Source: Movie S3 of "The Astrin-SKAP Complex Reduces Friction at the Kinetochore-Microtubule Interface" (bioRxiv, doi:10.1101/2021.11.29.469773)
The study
The authors film dividing human Rpe1 cells with and without the Astrin-SKAP complex, a kinetochore component, and use laser ablation to test what it does mechanically where kinetochores hold spindle microtubules.

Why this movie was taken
It is the control example (not SKAP-depleted; controls received luciferase siRNA) of the k-fiber cutting experiment. In a metaphase cell, a laser cuts a k-fiber, the microtubule bundle attached to a kinetochore, and the sister kinetochores are then tracked. One grey channel shows both kinetochores (GFP-CenpA) and centrioles (centrin1-GFP, used to mark the spindle poles); microtubules are not labelled. Single panel, spinning disk confocal. The printed clock is in seconds, from -36 to 93.5, with ablation at time 0, marked by a yellow arrow according to the legend. Frames are 3 s apart before ablation and 0.5 s apart after it. Scale bar 10 µm.

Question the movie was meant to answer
How do the two sister kinetochores, and the distance between them, behave before and after the k-fiber attached to one of them is cut?

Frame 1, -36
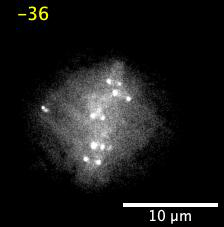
This is a human Rpe1 cell at metaphase, its chromosomes held at the spindle equator by opposing pulls. GFP-CenpA marks the centromeric chromatin under each kinetochore, so each chromosome can be read as a pair of sister spots. K-fibers, unlabelled here, link each sister to one pole. Their plus ends grow and shrink at the kinetochore while it keeps its grip, and the centromeric chromatin between sisters acts as a spring: the distance between them reports tension. In other work, metaphase pairs oscillate, the leading sister riding a shortening k-fiber while the trailing sister's fiber lengthens and resists.

Cutting one k-fiber will disconnect a sister from its pole's pull, probing how fast the spring relaxes and how readily kinetochores move when that load drops. With SKAP present, this cell sets the normal response.

Now the spindle is intact and bioriented. About five pairs form a plate, each lying roughly along the pole-to-pole axis, with sisters about 0.9 to 1.6 µm apart. That spread probably reflects differing tension, though tilt out of the focal plane also shortens apparent distances. A tight centrin1-GFP centriole doublet marks one pole, roughly 6 µm from the plate; the opposite pole is not visible, probably out of focus.

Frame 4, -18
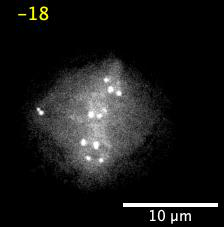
The spindle is still uncut, and its chromosomes move independently as each pair's k-fibers grow and shrink. In the upper part of the plate, one pair relaxes from about 1.5 to 1.0 µm. Both sisters shift toward the visible pole, but the far sister travels about twice as far and closes on its partner. That pole moves outward by roughly 0.5 µm too, so the near sister hardly gains on it. Probably the far sister's k-fiber is lengthening while the near sister's stalls, unloading the centromere spring, although tilt could add to the shortening.

The lowest pair instead moves away from this pole with its spacing held near 1.4 µm, as expected if one k-fiber shortens while the other lengthens under load. Just above it, overlapping spots rearrange into a clearer pair about 1.4 µm apart; that cluster probably holds parts of two chromosomes, so its earlier pairing is uncertain. Tension thus varies widely before any cut, a baseline the ablation response must exceed.

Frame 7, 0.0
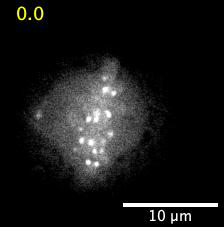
The targeted pair now loses stretch, as expected if the cut has just freed one sister from its pole. The arrow had marked the k-fiber on the visible-pole side of the second-lowest pair. Until -6 that near sister was heading for its own pole, closing on it by about 0.5 µm in 12 s (roughly 3 µm/min) with the centromere stretched to about 1.4 µm, so its k-fiber was probably shortening under load. By 0.0 the run has stopped and the sisters are about 1.0 µm apart, the near one shifting about 0.2 µm back from its pole and the far one about 0.2 µm toward it. Such converging motion suggests elastic recoil of the centromeric chromatin, though the unlabelled cut cannot be seen.

Shortening alone does not prove release. The untargeted lowest pair also shrinks, from about 1.4 to 0.9 µm, starting before the clock reaches 0. The centriole signal fades while new kinetochores appear, so the spindle has probably tilted or the focal plane moved, which could shorten apparent distances. The target's far sister also separated from an overlapping kinetochore, supporting the earlier idea of two chromosomes there.

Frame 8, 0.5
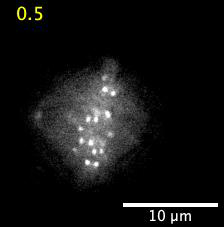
The targeted centromere stays relaxed: its sisters remain about 1.0 µm apart, and the pair has not moved measurably toward either pole. No further recoil is detectable in this half second, so most of the visible shortening happened before the 0.0 frame. If the cut freed the near sister, the chromatin spring probably gave up its stored stretch quickly, and any slower relaxation is too small to see here.

The pair's stillness does not mean the intact k-fiber has stopped pulling or that the kinetochore is gripping rigidly. Metaphase chromosomes typically move about 1–2 µm/min, or only 0.01–0.02 µm in this time. In other work, dynein recaptures cut k-fiber stubs and restores tension over seconds, so there is no sign of that yet.

The untargeted lowest pair also holds at about 0.9 µm. Shortening in both pairs still leaves tilt as a possible contributor, and one kinetochore brightening in place probably reflects a small focus change.

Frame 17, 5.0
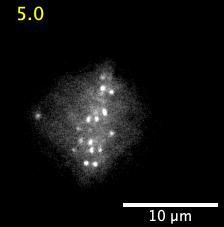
Five seconds after the cut, the targeted centromere is still slack. Its sisters remain about 1.0 µm apart, with no net shift toward the intact k-fiber's pole, so neither re-tensioning nor poleward pull is visible. Known chromosome speeds predict only 0.1–0.15 µm of travel in this time, so a slow or paused intact k-fiber is possible. The pair's near sister steadily dims from about 3 s, probably leaving focus because CENP-A is stably bound to chromatin. Out-of-plane tilt could therefore hide some stretch.

Nearby chromosomes still move. In the small pair between the target and the lowest pair, both sisters shift toward the visible pole. The near sister leads by about 0.3 µm, the far one follows by about half as much, and their spacing grows from roughly 0.75 to 0.9 µm. The near sister's k-fiber is probably shortening and stretching this centromere, although plate drift may contribute. The lowest pair stays near 0.9 µm, so low stretch still isn't unique to the target.

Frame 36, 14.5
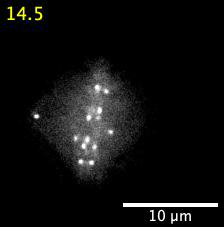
The targeted centromere begins to regain stretch, as expected if the cut k-fiber stub is being pulled again. Its sisters are still about 1.0 µm apart at 11.5, then separate to about 1.2 µm by 14.5. From 10 s the near sister leads toward its own pole, moving about 0.4 µm while the far one follows by about half that and the pole stays put. A disconnected pair pulled only by its intact k-fiber should move the other way, so recapture of the stub by dynein, known from other work, is plausible here.

Neighbours weaken that reading: the two lower pairs also shift poleward by 0.3–0.5 µm and widen slightly, to about 1.1 µm. Part of the motion is probably shared plate movement or spindle rotation, leaving only a small excess stretch in the target. The near sister faded further, then returned by 10 s as the centriole brightened, supporting the earlier focus explanation but leaving 6–8 s unreadable for this pair.

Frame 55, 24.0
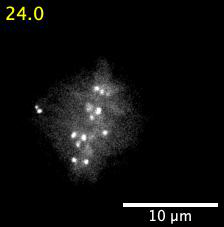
The targeted chromosome keeps travelling as a unit toward the pole on its cut side, which is what recapture of the stub would produce once the far k-fiber begins to lengthen. Its near sister closes on that pole from about 4.7 to 4.5 µm and the far sister from 5.9 to 5.6 µm, so the far one catches up slightly and the spacing eases only from about 1.2 to 1.1 µm. In other work dynein carries severed k-fiber ends poleward, starting about 15 s after the cut on average (PMC4728446), so both direction and timing fit. The mild slackening suggests that the far k-fiber is growing without resisting much, leaving the centromere spring lightly loaded.

The movement is not unique to the target. Both sisters of the untargeted lowest pair come about 0.2 µm nearer the pole, and the small pair's near sister about 0.35 µm, while the central cluster does not. The lowest pair also stretches steadily from about 1.15 to 1.3 µm, so stretch differs between chromosomes even though poleward motion is shared. The spindle is probably rotating as well: the pole shifts about 0.6 µm along the plate direction and its centrioles resolve into a doublet, while the lower plate swings poleward. The small pair's far sister fades, probably leaving focus.

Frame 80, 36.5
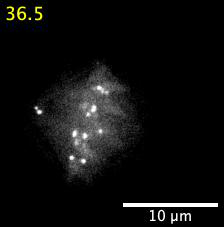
The targeted chromosome stops its advance, and its near sister holds its place about 4.4 to 4.5 µm from the visible pole. Spacing dips to about 1.0 µm near 30 as the far sister makes a last small move toward that pole, then returns to about 1.1 µm by 36.5 as the far one withdraws by roughly 0.1 µm. Both sisters shift slightly in the other direction after about 26, but the pole swings back a little too, so the pair has hardly moved relative to it. A chromosome pulled only by its intact k-fiber should drift off toward the far side. This one does not, so the cut side is probably bearing some load, though bridging microtubules between the sister k-fibers, known from human cells (PMC4728446), could also hold it.

Neighbours keep moving. The untargeted lowest pair stays stretched near 1.3 µm while its near sister comes about 0.4 µm closer to the visible pole. The central cluster and the lone kinetochore also approach by about 0.4 µm, and the pole itself barely moves. The target's standstill therefore reflects its own balance of forces and is not simply shared spindle motion, although an ordinary pause in oscillation would look the same.

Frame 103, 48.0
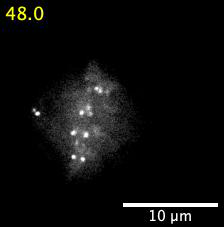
The targeted centromere now regains stretch, so its near sister is probably being pulled toward its own pole again. The sisters widen from about 1.1 to 1.35 µm, mostly after 42, approaching their pre-cut 1.4 µm. They separate in both directions, each moving about 0.1 µm toward its own pole. Opposing forces on both sides would do this, as would recapture of the cut stub by dynein, known from other work. This strengthens the idea that the cut side carries load, though the unlabelled stub cannot confirm reconnection.

The untargeted lowest pair relaxes from about 1.3 to 1.0 µm, its near sister moving about 0.2 µm away from the visible pole. These opposite changes argue against shared tilt, but local tilt or the near target sister's changing spot shape could still bias the measurement. In the central cluster, two kinetochores move 0.5–0.7 µm toward the visible pole, exceeding that pole's outward shift of about 0.2 µm; their k-fibers are probably shortening, with some plate motion added.

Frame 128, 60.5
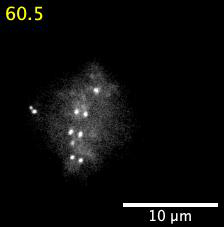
The targeted centromere gives up the stretch it had just regained, so restored tension is not being maintained. Its sisters stay near 1.35 µm until about 52, then narrow to about 1.1 µm by 56.5 and 1.0 µm by 60.5. Both move toward the visible pole, the far sister by about 0.6 µm and the near one by 0.3 µm. That pole shifts outward by a similar 0.3–0.4 µm, so the near sister simply keeps pace with it while the far sister closes in. The far k-fiber is therefore probably lengthening with little resistance, letting the chromatin spring recoil. A chromosome pulled only from the far side should not move this way, so the cut side may again hold some load, though shared spindle drift could carry the pair.

In the central cluster, two kinetochores about 1.0 µm apart travel together by about 0.5 µm, while the lowest pair moves less and stays slack near 0.9–1.0 µm. Part of this motion is thus shared, but the target's narrowing is much larger than the lowest pair's, though tilt may contribute.

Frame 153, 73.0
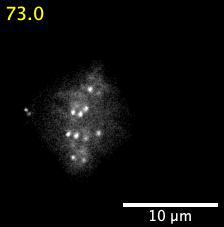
The targeted centromere goes slacker still, giving no sign that tension is being restored. Its sisters hold near 1.0 µm until about 67, then close to roughly 0.85 µm as the far one shifts about 0.4 µm toward the visible pole and the near one only about 0.2 µm. That pole shifts outward by about 0.6 µm, so the near sister does not keep pace and ends about 5.0 µm from it, compared with 4.5 µm before. The earlier suggestion that the cut side bears load again therefore gains no support: the near sister is being left behind, while the far k-fiber gives ground and the chromatin spring relaxes.

Neither change is specific to the cut. Near sisters in the lowest and central pairs also fall 0.3 to 0.5 µm farther from this pole, so the half-spindle is probably lengthening or tilting as a whole. The central pair shrinks from about 0.95 to 0.8 µm, and kinetochores entering and leaving focus fit spindle tilt. The lowest pair instead stretches from 0.9 to about 1.2 µm as its far sister leads away from the visible pole, probably on a shortening k-fiber. Chromosomes thus still load and unload separately.

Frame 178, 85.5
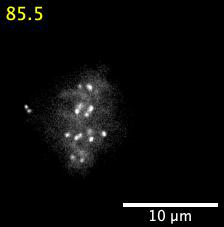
The targeted centromere recovers slightly, but its near sister gains nothing on its own pole, so the widening is not evidence of a renewed pull on the cut side. Both sisters and that pole make the same excursion, about 0.2 µm inward until 79 and then back outward, leaving the near sister about 5.0 µm from the pole throughout. Spacing rises from about 0.85 to 1.0 µm, still below the pre-cut 1.4, because the far sister ends about 0.2 µm farther from the visible pole. Its k-fiber may be shortening again.

The lowest pair makes the same excursion, so spindle rotation or drift probably carries all of them. Its own stretch peaks near 1.2 µm at about 77, then relaxes to about 1.05 µm as the target widens.

The far sister's spot resolves into two from about 81.5, probably as another chromosome's kinetochore enters focus. I pair the target with the nearer one, but overlap makes the recent spacings less certain; the other candidate is about 1.35 µm from the near sister.

The central pair moves away from the visible pole, far sister leading by about 0.65 µm against 0.4, and stretches from 0.8 to about 1.1 µm. Its far k-fiber is probably shortening, more strongly than the target's.

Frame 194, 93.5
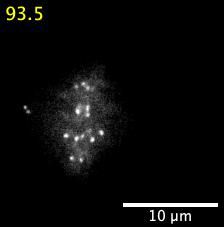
The targeted centromere shows no clear return to its pre-cut stretch by the end of the movie. With the pairing used so far, its sisters go from about 1.0 to 1.1 µm, within measurement error, as the near one shifts barely 0.1 µm toward its pole and the far one stays put. The kinetochore beside the far sister separates further from it. If that were the true sister, spacing would instead be about 1.35 rising to 1.7 µm, implying restored tension, so the earlier finding of low stretch since 81.5 depends on pairing.

Chromosomes still move separately: the lowest pair holds near 1.0 µm, while two far-side kinetochores, one in the central cluster and one outermost near the target, move about 0.3 µm toward the visible pole, probably on lengthening k-fibers.

Overall, the target lost stretch around the cut, then travelled toward the pole on its cut side from about 10 to 26 s, as recapture of the stub predicts, and never ran toward its intact side in that period. Stretch returned most clearly from 42 to 52, then fell again. Neighbouring chromosomes shared much of the poleward travel, so recapture is plausible but not proven by this pair alone.

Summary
In this control Rpe1 cell at metaphase, k-fibers from both poles hold each chromosome. Their plus ends grow and shrink at the kinetochores, while the centromeric chromatin between sisters acts as a spring; GFP-CenpA spacing reports its stretch. Before the cut, chromosomes moved independently and spacings ranged from about 0.9 to 1.6 µm. The targeted pair was stretched to about 1.4 µm by -12, its near sister advancing on the visible pole, then narrowed to 1.0 µm by 0.0, consistent with recoil after one k-fiber lost its pole connection. It stayed slack through 11.5. From 10 to 26 both sisters moved toward the pole on the cut side, the near one leading at first as spacing rose to 1.2 µm, the far one then following. The near sister next held 4.4 to 4.5 µm from that pole while the pair re-stretched to 1.35 µm by 48. That stretch was lost by 60.5; spacing fell to 0.85 µm at 73 and ended near 1.1 µm, though the pairing is uncertain from 81.5. Meanwhile the spindle probably rotated, tilted and drifted. No anaphase separation occurred.

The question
The movie answers this partly. Before the cut, the targeted sisters were stretched to about 1.4 µm and moving toward the visible pole. By 0.0 they had converged to about 1.0 µm. From about 10 s the near (front) sister moved toward its own pole, from 5.1 to 4.4 µm away by 26, and the far (back) sister followed, from 6.1 to 5.5 µm. That is the order and direction expected if dynein pulls on the new k-fiber end, and the timing fits the roughly 15 s average delay reported elsewhere (PMC4728446). But the neighbours below approached the pole by 0.6 to 1.0 µm in the same period, so shared spindle motion contributes. Spacing rose with the front sister's first advance and most clearly from 42 to 52, without lasting recovery. Relaxation speed is not resolved. The cut and stub are unlabelled, the untargeted lowest pair also shortened around time 0, and tilt affects spacing. Without the SKAP-depleted comparison, this movie cannot show what SKAP does.

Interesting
1. The targeted pair did not run toward its intact side after the cut: its near sister was about 5.3 µm from the visible pole at 0.5 but 4.5 µm at 24 and 60.5, drifting back to 5.0 µm only by 73, when its neighbours did too. Stub recapture or bridging microtubules linking opposing k-fibers may carry load, but spindle tilt could contribute. Confidence is low to moderate. Labelled tubulin with 3D tracking, with dynein or PRC1 depleted, would test this.

2. The targeted centromere stretched to 1.35 µm by 48 and slackened by 60.5. The near sister kept its distance from its pole while the far one pulled away and then came back, so the intact k-fiber switching between shortening and lengthening against a held cut side is one explanation; reconnection and loss of the cut fiber is another. The spacing change is moderately certain, the cause is not. Imaging the stub and dynein, or cutting it again, would separate these.

3. Untargeted pairs changed stretch separately: from 14.5 to 24 the lowest pair widened while the target eased. A loss of 0.4 µm within 6 s is nonetheless unusual: in the paper's uncut control movie only about 2% of 6 s steps narrowed by 0.35 µm or more, though pairs there were less stretched, near 0.9 µm. This suggests that load is set largely per chromosome, and that the target's narrowing exceeds ordinary fluctuation, with moderate confidence. 3D tracking of all pairs in uncut cells would test it, and measure how much neighbours move together.

